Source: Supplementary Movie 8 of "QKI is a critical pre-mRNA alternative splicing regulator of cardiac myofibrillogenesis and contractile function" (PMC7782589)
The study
The authors delete the RNA-binding protein QKI from human embryonic stem cells with CRISPR/Cas9 (targeting exon 3), differentiate the cells into monolayer sheets of heart muscle cells, and ask what QKI does in cardiomyocyte differentiation and contraction. They also put back single QKI isoforms (QKI-5, QKI-6 or QKI-7) under a doxycycline-switched promoter.

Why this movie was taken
It is one of a set comparing spontaneous activity of such sheets. Here the cells are QKI-deleted and carry inducible QKI-5, with doxycycline added (QKI-5 on); a companion movie shows the same kind of cells without doxycycline. The sheet is at differentiation day 15. The view is a single greyscale panel that looks like transmitted light, with no fluorescent marker shown. The parent clone, the day doxycycline was started, frame interval and scale are not stated for this movie; no clock or scale bar is visible in the frames supplied.

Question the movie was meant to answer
Does the sheet move on its own when QKI-5 is supplied, and if so, how strongly and how evenly across the field?

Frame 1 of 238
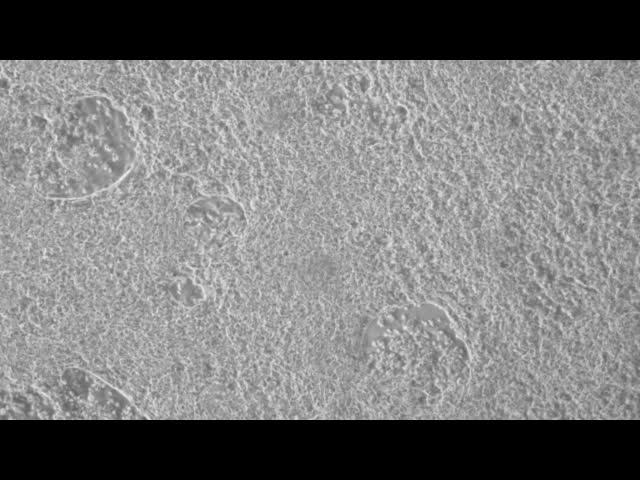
This is a confluent sheet of heart muscle cells derived from human stem cells, at differentiation day 15. In a working sheet, pacemaker-like cells depolarise spontaneously and gap junctions pass the action potential on. Calcium entering each cell triggers further release from the sarcoplasmic reticulum, myosin pulls on actin in the sarcomeres, and adherens junctions pass the force to neighbours. These cells lack their own QKI, an RNA-binding protein that guides alternative splicing; in other work its targets include transcripts for sarcomere and cytoskeletal proteins. Doxycycline switches on only QKI-5, the mainly nuclear isoform, so the movie asks whether its nuclear role is enough to support beating.

The cells have packed into a dense layer, whose fine grain comes from refraction at crowded cell edges and does not resolve sarcomeres. The layer is interrupted by several rounded openings holding scattered rounded cells or debris. Smooth, arched rims border the larger ones, probably where the sheet has pulled back under its own tension, though fluid-filled domes or patchy attachment could look similar. These rims should serve as good markers of tissue displacement. A single frame cannot show whether the sheet is contracting, relaxed or quiescent, and texture alone does not prove that every cell is a cardiomyocyte.

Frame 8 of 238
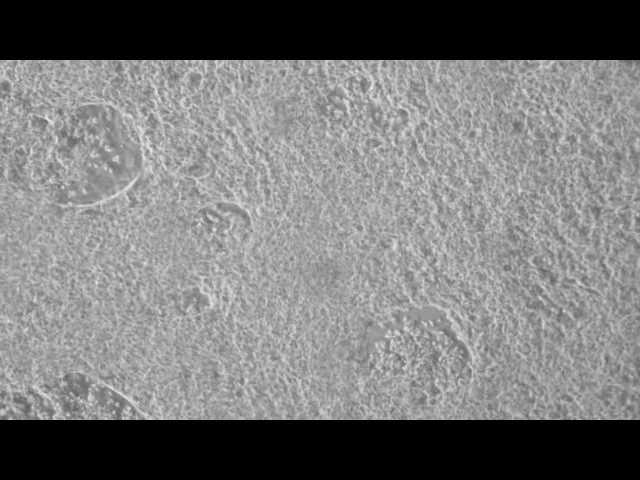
The sheet moves on its own, in a pattern that fits the start of a contraction: cells probably shorten as calcium-activated myosin pulls on actin, and junctions carry the load to their neighbours. Tissue around the openings nearest the upper-left corner stays almost still for the first few frames, then shifts quickly toward the sheet's centre and stays displaced through this frame. The sheet around the lower-right opening moves the same way but only about a third to a half as far. The cells or debris lying inside that opening do not move at all, so they probably rest on the dish, and stage drift cannot explain the motion.

The tissue also deforms. The two smaller openings narrow slightly and change outline, while a curved fold or gap appears between the largest opening and its neighbour, suggesting local compression or buckling. The regions that move most need not be pulling hardest, since passive areas can be dragged. No return stroke has appeared, so relaxation from an earlier beat or a one-way tension shift remains possible.

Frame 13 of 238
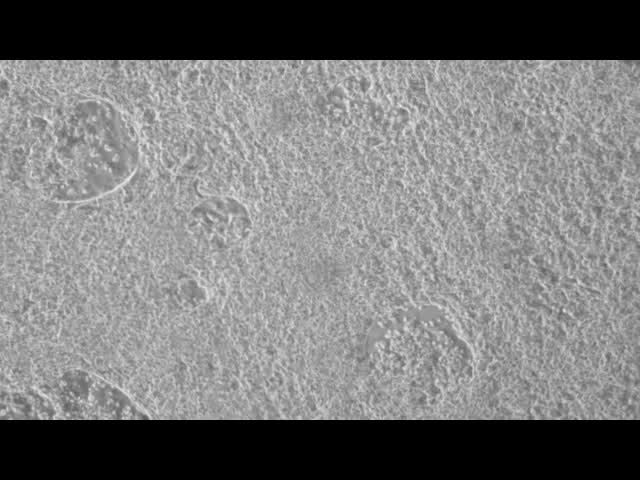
The sheet now makes the return stroke that was missing, so the one-way tension shift considered earlier becomes unlikely and a beat more convincing. Tissue around the upper-left openings holds its displaced position for about a frame, then moves back toward that corner over several frames. The middle opening widens and rounds again, and the fold beside it becomes a short hooked line, as expected if local compression is easing. The lower-right opening again barely moves, so the response remains uneven.

This is probably relaxation. In cardiomyocytes, SERCA pumps calcium back into the sarcoplasmic reticulum while the sodium-calcium exchanger exports some. Calcium leaves troponin, cross-bridges detach, and stretched titin, matrix and neighbouring tissue pull the sheet back. The quick first shift and more gradual return fit contraction then relaxation, though motion alone cannot exclude the reverse order or active pulling from outside the field. One cycle cannot establish a rhythm.

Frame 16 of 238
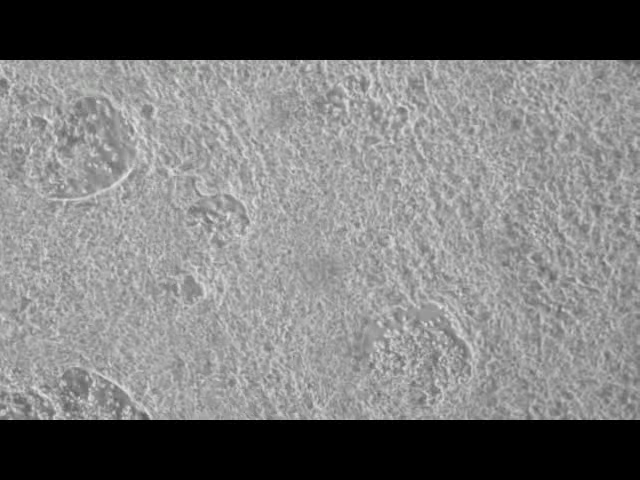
The sheet finishes the return stroke and then drifts slightly past its starting position. Tissue around the upper-left openings keeps creeping toward that corner in small steps; by frame 15 it is about where it was in frame 1, and by this frame it has gone a little farther toward the upper edge. The rims of the largest and middle openings stay almost constant in shape, so this part of the layer is now mostly being carried along rather than deforming strongly. The sheet beside the lower-right opening creeps the same way, about half as far, so movement is graded rather than confined to one side.

A quick shift followed by this slow tail still suits contraction then relaxation. The tail probably reflects the last calcium being cleared and cross-bridges detaching, together with slow viscoelastic recoil of the sheet and matrix; motion alone cannot separate these. The small overshoot is less expected from recoil alone, so a weak new pull toward the upper edge may already be starting. Fine lines radiating between the largest and middle openings look clearer in this frame, perhaps a pucker where tension is redistributing, but the image texture also softens here, so this is uncertain. Rhythm remains untested until a second beat.

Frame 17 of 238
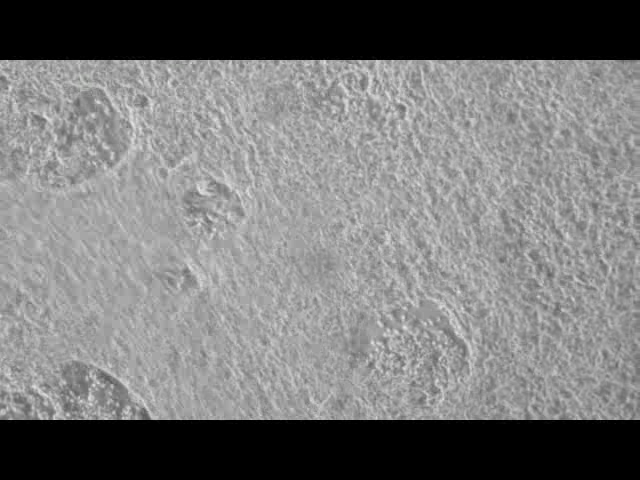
The sheet suddenly moves fast again, so this is more than the slow end of relaxation described at frame 16. Within one frame, tissue around the upper-left openings jumps toward that corner, much farther than in the preceding creep. The middle opening becomes taller and rounder as the hooked fold beside it opens out, so local compression is released or the tissue is being stretched. The shift shrinks with distance, and the lower-right opening moves only a little.

A jump this abrupt could be a new contraction, with calcium-activated myosin pulling from near or beyond the upper-left corner. In that case the earlier move toward the centre may have been relaxation or a pull from another region, and my assignment of the two phases is now uncertain. Rapid elastic recoil as opposing tension drops is the main alternative. The oblique streaks between openings are probably motion blur and compression, not aligned myofibrils. The next frames should show whether this position is held or released.

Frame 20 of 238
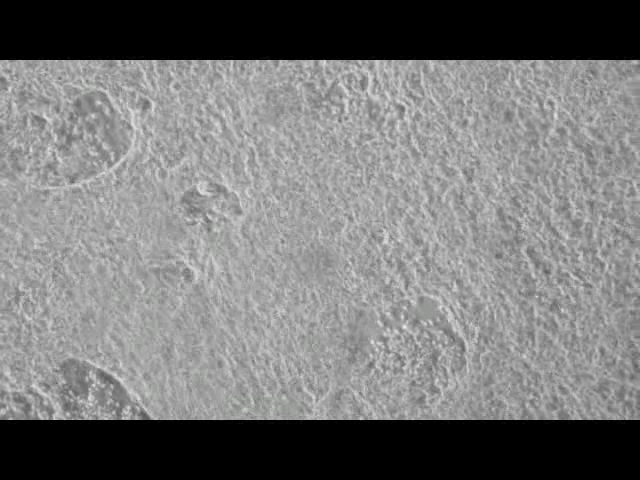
The sheet is now shortening locally and then holding, which makes active contraction more likely than the passive recoil I kept open at frame 17. The rim of the largest opening shifts slightly toward the sheet's centre, while tissue below and beyond the middle opening moves the opposite way, so the layer converges between them. The middle opening flattens as its far edge is drawn in, and the smallest is pulled into a drawn-out pucker. Most of this happens in one frame, a little more in the next, then almost nothing.

Cardiomyocytes around these openings are probably near peak shortening, with calcium still on troponin and cross-bridges attached. The tall, round shape at frame 17 now looks like a brief stretch, as if one region pulled before its neighbours, perhaps because activation reached them later. The sheet around the lower-right opening now catches up: it moves toward the upper left in its turn, to about 60% of the displacement beside the smallest opening, peaking a frame or two later. The whole field therefore shares this contraction, unequally. The hold is short, partly a near-repeat of the previous frame, and no return stroke is visible yet.

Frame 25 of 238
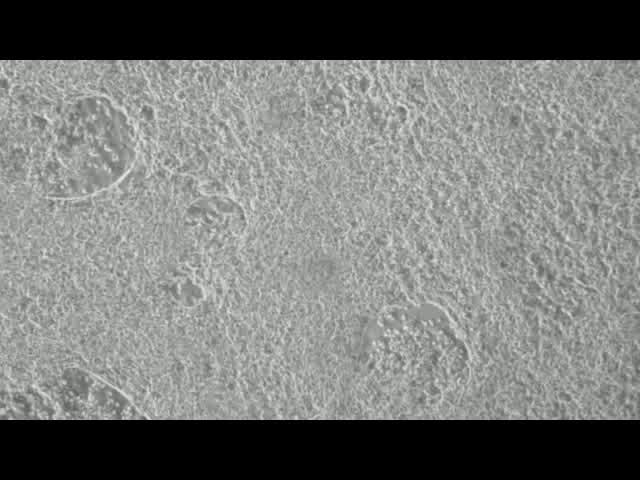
The sheet is now relaxing, with the return stroke that was missing at frame 20. After the brief hold, tissue around the left-hand openings moves back gradually over about four frames, away from the upper edge. The smallest opening changes most, going from a drawn-out pucker to a rounded hole, while the middle one regains a smooth arched rim and the largest lengthens slightly. The lower-right opening follows in the same direction but travels less, so movement remains graded across the field.

Fast shortening, a short hold and slower recovery fit a cardiomyocyte twitch. Probably calcium is being cleared and cross-bridges are detaching faster than they re-form, letting titin, matrix and neighbouring tissue restore shape. This makes frames 17–20 the firmer contraction; which half of the earlier cycle was active remains uncertain. Repeated movement suggests recurrent activity, but not yet a regular rhythm. The abrupt sharpening of texture in this frame is probably compression, not cell reorganisation.

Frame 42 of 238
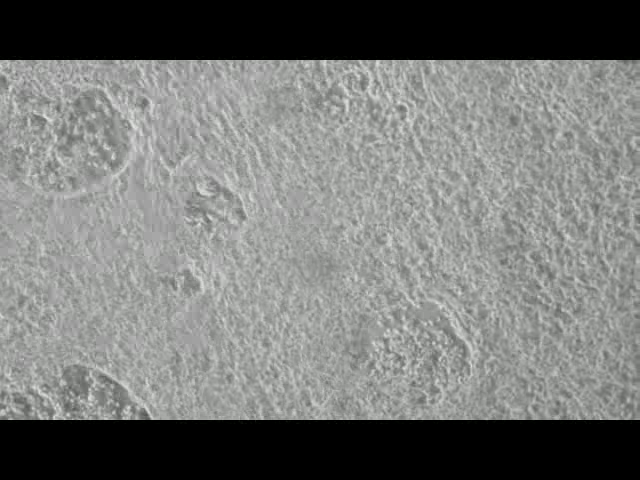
The sheet now repeats the earlier sequence in the same order, the first good evidence of recurrent excitation. After a near-still pause, tissue around the left-hand openings moves toward the sheet's centre by frame 33, and a curved fold forms beside the middle opening. It returns slowly through frame 39 as that opening rounds up, then jumps toward the upper-left corner. The middle opening is now taller and angular and the fold is V-shaped, much as at frame 17; the smeared texture is probably fast motion plus compression.

The two jumps are about 25 frames apart, so the movements I treated as separate beats may be two parts of one cycle. The pause argues against the inward move being simply continued recoil. No comparable pause separates the inward move from the jump, so both may belong to one long contraction in which regions pull in turn, because activation is patchy or because stronger areas stretch weaker ones; two independent pacemakers could look similar. The sheet around the lower-right opening goes through the same sequence at nearly the same time, a third to a half as far in the inward phase, so QKI-5-supplied cells produce clear, graded motion; regularity needs more cycles.

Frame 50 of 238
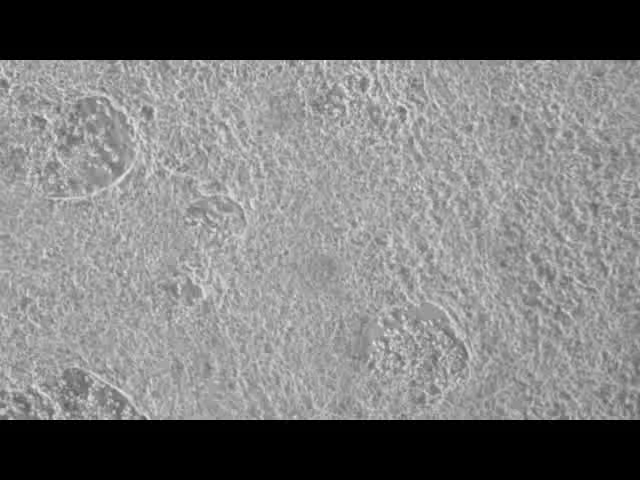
The sheet completes a second twitch: cells shorten, hold briefly, then relax. Just after the jump at frame 42, tissue below the middle opening is drawn up toward it and the smallest opening stretches into a pucker. This peaks around frames 45–46. By frame 49 the tissue has moved back, the smallest opening is a compact hole again, the middle one regains its arched rim, and frame 50 is almost still. The sheet around the lower-right opening makes the same excursion, about 60% as large, and its upper rim slides over contents that stay put.

These stages match frames 17, 20 and 25, each about 25 frames later, so the same region probably contracts in the same order on each cycle. That favours recurrent excitation along a repeatable route, although one repeat cannot establish a steady rhythm. Calcium release and reuptake therefore probably still cycle in QKI-5-supplied cells, but tissue movement does not measure either. Texture sharpens abruptly by frame 49 through compression, which may make the end of relaxation look faster than it was.

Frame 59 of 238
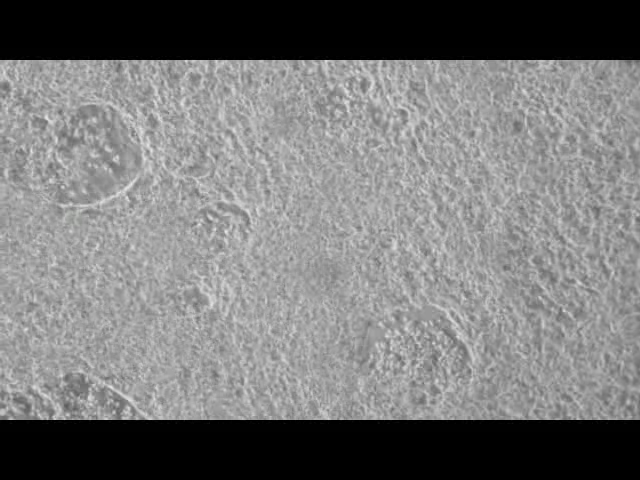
The sheet begins its sequence a third time, so the excitation now looks roughly regular as well as recurrent. After a near-still rest through about frame 53, tissue around the upper-left openings moves toward the sheet's centre, slowly at first and then in larger steps to frame 59. A curved fold reappears between the largest and middle openings, as at frames 8 and 33. With about 25 frames between these inward moves, a pacemaker-like source probably fires at a fairly steady rate, though three cycles are few and the real-time rate is unknown.

The lower-right opening shifts only slightly, so tissue between it and the upper-left openings is being shortened. Cells there may be contracting and dragging the upper-left region inward, buckling it at the fold. The start is more gradual than the one-frame jumps at frames 17 and 42, perhaps because cells are recruited progressively; falling tension beyond the upper-left corner remains an alternative.

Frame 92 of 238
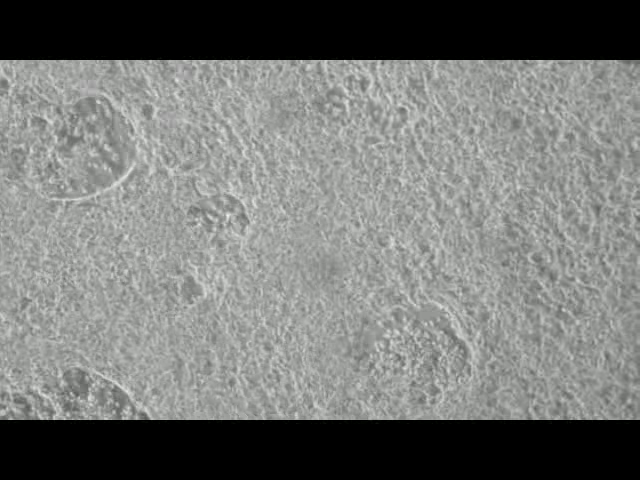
The sheet completes its third cycle and is well into a fourth, again about 25 frames later, so excitation looks more regular. After the inward phase at frame 59, tissue around the upper-left openings moves back by frame 67, already slightly past rest. It then jumps at 68, and by frame 70 it has moved farther still, with the smallest opening drawn into a pucker. Most of this reverses by frame 73, and the sheet nearly rests through frames 76–79. By frame 83 it is inward again, then returns gradually; now the hooked fold and rounded middle opening closely match frame 67, just before the strong shift.

The lag between inward movement and sharp shift stays similar. This favours one excitation reaching regions in turn over two unrelated pacemakers, which should drift apart, though few cycles are available. Cells probably clear calcium and relax sufficiently between beats, because the shapes recur without obvious weakening. The sheet around the lower-right opening beats in step, peaking near frame 71 at about 60% of the left-hand displacement, so QKI-5-supplied tissue beats together but with graded amplitude; this movie alone cannot credit QKI-5.

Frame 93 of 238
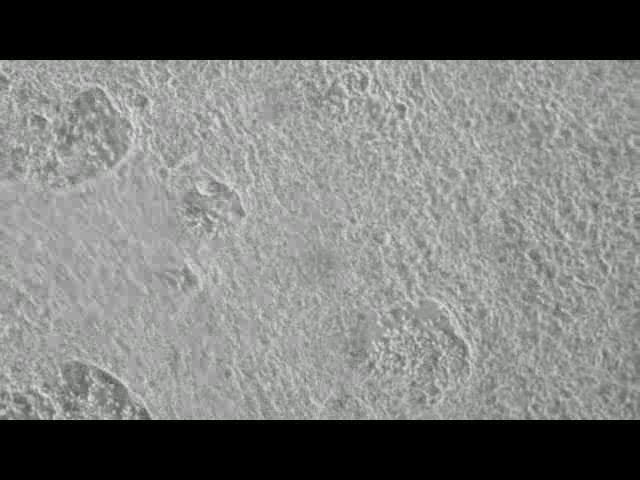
The sheet fires the strong phase of its fourth cycle, as the match between frames 92 and 67 predicted. Within one frame, tissue around the upper-left openings and the one at the lower-left edge jumps toward the upper-left corner. The middle opening becomes taller and more angular, and the hooked fold beside it opens into a V. The lower-right opening shifts only slightly, so the tissue between is briefly stretched.

Similar jumps at frames 17 and 42, and another between 67 and 70, keep the spacing near 25 frames, which supports a steady pacemaker-like source. The abruptness suggests that many coupled cardiomyocytes shorten almost together, probably because the action potential triggers calcium release in them nearly simultaneously. Cells nearer the corner probably pull before those around the middle opening, although elastic recoil may add to the speed. The smooth patch between the left-hand openings is compression of fast motion, not cell loss.

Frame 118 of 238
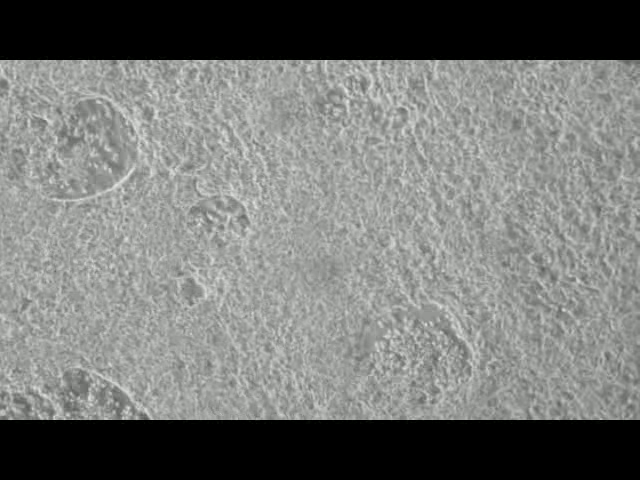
The sheet completes its fourth strong twitch and is now finishing the inward phase of a fifth cycle, poised where the next strong contraction should follow. At frame 97, cells are still shortened, with the smallest opening drawn into a pucker. By frame 101 nearly all of that displacement has reversed, and the tissue rests through about frame 104. By frame 110 the upper-left region is inward again, with the curved fold back, and it then returns gradually.

At frame 118 the largest opening is almost back at its resting position, yet the middle one stays rounder, with the hooked fold beside it. Its neighbourhood is therefore probably still under uneven load, as at frames 67 and 92. Matching stages keep the cycle near 25 frames, perhaps slightly longer, since the next jump has not come. The same route is probably excited each time, with calcium cleared between twitches. The sheet around the lower-right opening twitched in step, peaking at frames 96–97 at about 60% of the left-hand displacement, so beating is shared across the field, graded in size, with no obvious fading.

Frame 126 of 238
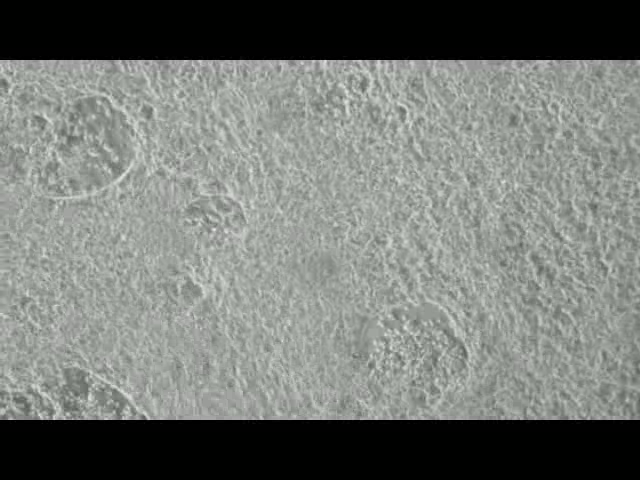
The sheet fires the fifth strong twitch right where it was poised, and most of the relaxation follows. Within one frame of 118, tissue around the left-hand openings jumps toward the upper-left corner, and the hooked fold opens into a V. By frame 121 the middle opening is flatter and the smallest is pulled into a pucker, a shape largely held at 122. Cells probably shorten together as calcium release peaks, hold briefly, then recover more slowly as calcium is cleared. The smallest opening is compact again by frame 125, and by 126 only a slight displacement remains.

With strong jumps starting near frames 17, 42, 68, 93 and 119, the cycle stays at 25 to 26 frames, supporting a stable pacemaker-like source. The sheet around the lower-right opening swings the same way, about 60% as far, and peaks about a frame later, while the cells or debris inside that opening stay put. It may be contracting more weakly or simply being dragged by its neighbours.

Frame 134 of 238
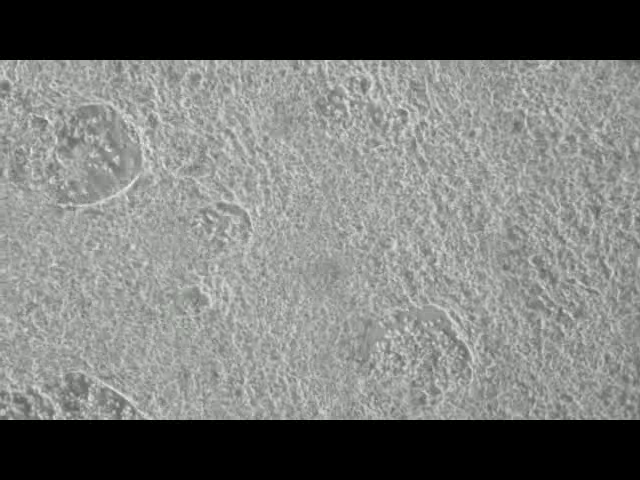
The sheet rests briefly, then starts a sixth cycle, with the inward phase again leading. Through frame 131 the tissue barely moves, a diastole-like pause in which cells have probably cleared most of their calcium and pacemaker-like cells are drifting back toward threshold. By frame 133 the layer around the largest, middle and smallest openings is moving toward the sheet's centre, and by 134 it has gone farther. The largest opening narrows slightly and a line of folding tissue sharpens toward the middle one, as expected if the layer between them is being loaded, although a compression refresh also crisps the texture here.

Earlier inward moves came about 25 frames apart, so this start is on time and the source still looks steady. The sheet beside the lower-left opening moves inward with the rest, about three-quarters as far as the tissue below the largest opening, although what lies inside the opening stays fixed. Around the lower-right opening the sheet moves less, and more on the side facing the left-hand openings than on the far side. Displacement therefore falls off toward the lower right, so the tissue between is shortening: cells there are probably contracting and dragging the upper-left tissue toward them, but passive release of tension beyond the corner remains possible.

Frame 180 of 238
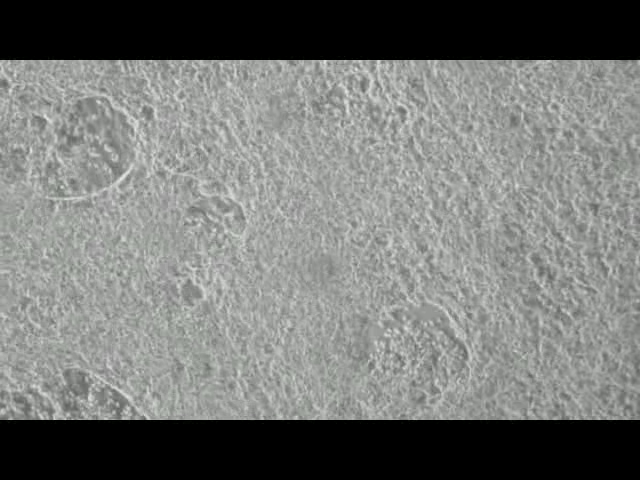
The sheet beats on without visible fading and is now back near rest, after two more strong twitches in its familiar two-part order. The inward phase that began by frame 134 peaks near 136 and returns by about 142. Tissue around the left-hand openings then jumps toward the upper-left corner over frames 144–146, with the V-shaped fold and drawn-out smallest opening, holds to 147, and is almost relaxed by 150 and at rest by 155. The next cycle follows: tissue moves inward through 158–161, returns gradually by 167, and by 171 has jumped again. The smallest opening is still drawn out at 174, but by 177 most of the displacement has reversed.

The tissue around the openings at frame 180 closely matches frame 155, so cells regain nearly the same resting length and the rims show no lasting tear or stretch. Jumps starting near 145 and 170 follow the one at 119 at 25–26-frame spacing. Steady timing and repeatable shape suggest stable pacemaking, with calcium reuptake keeping pace. The sheet around the lower-right opening beats in step at about 60% of the left-hand displacement in each strong phase. That steady gradient may reflect lasting differences in cell composition, coupling or attachment, or simply distance from the tissue that pulls hardest.

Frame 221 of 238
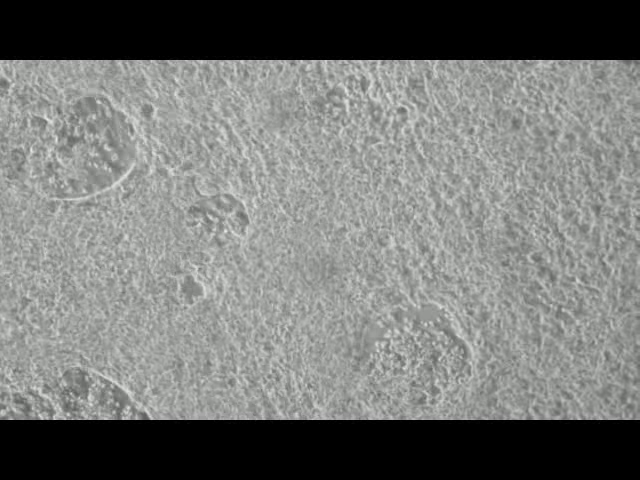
The sheet beats through another full cycle and is again poised for its strong contraction. It moves inward from about frame 184, peaks near 187 and returns by 193. At frame 196 tissue around the upper-left openings starts its jump toward that corner, with the V-shaped fold, and the rest of the field follows by 198. At 199 cells below the middle opening are still shortened, with the smallest opening drawn into a pucker; they relax through 202 and lie near rest at 205–209. The inward movement then arrives within three frames, peaks around 212–215 and recovers more slowly. At 221 the rounded middle opening and hooked fold match frame 118, just before a jump.

Timing still fits 25–26 frames, so pacemaking and calcium reuptake probably remain stable. The inward phase starts nearly midway between strong contractions, a long lag for simple conduction across one field. It runs into the jump without a pause, whereas the sheet rests after each strong twitch, so one long contraction with two mechanical phases is an attractive reading. In other heart-cell monolayers on rigid plastic, such multiphasic motion arises although the action potentials are alike, because stronger cells stretch weaker ones (PMC9299844). Slow conduction, coupled sources or faster alternating beats remain possible. The sheet around the lower-right opening again follows in step with smaller travel, so motion with QKI-5 supplied is coordinated but graded.

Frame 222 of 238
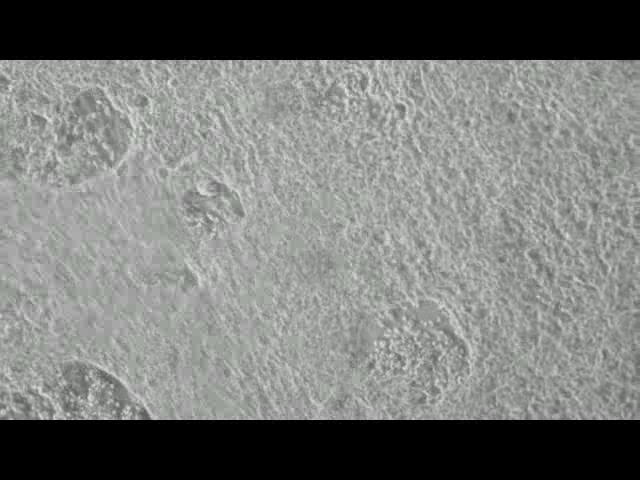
The sheet fires another strong contraction, as its poised state at frame 221 predicted. Within one frame, tissue around the largest, middle and smallest openings jumps toward the upper-left corner. The middle opening becomes taller and angular as its near rim is pulled away from its far side, and the hooked fold opens into a V. Cells nearer that corner probably shorten first, as calcium release in many coupled cells engages myosin almost together, stretching tissue that has not yet contracted. Stored elastic tension could add to the jump.

This comes about 26 frames after the last jump and about 103 after frame 119, close to four cycles, so pacing is still steady late in the movie. It does not settle whether one excitation or coupled sources set the two-part order. Tissue in the upper part of the sheet, well beyond the openings, also shifts modestly the same way, while the lower-right opening moves little. The smooth patch below the largest opening is motion and compression, not cell loss.

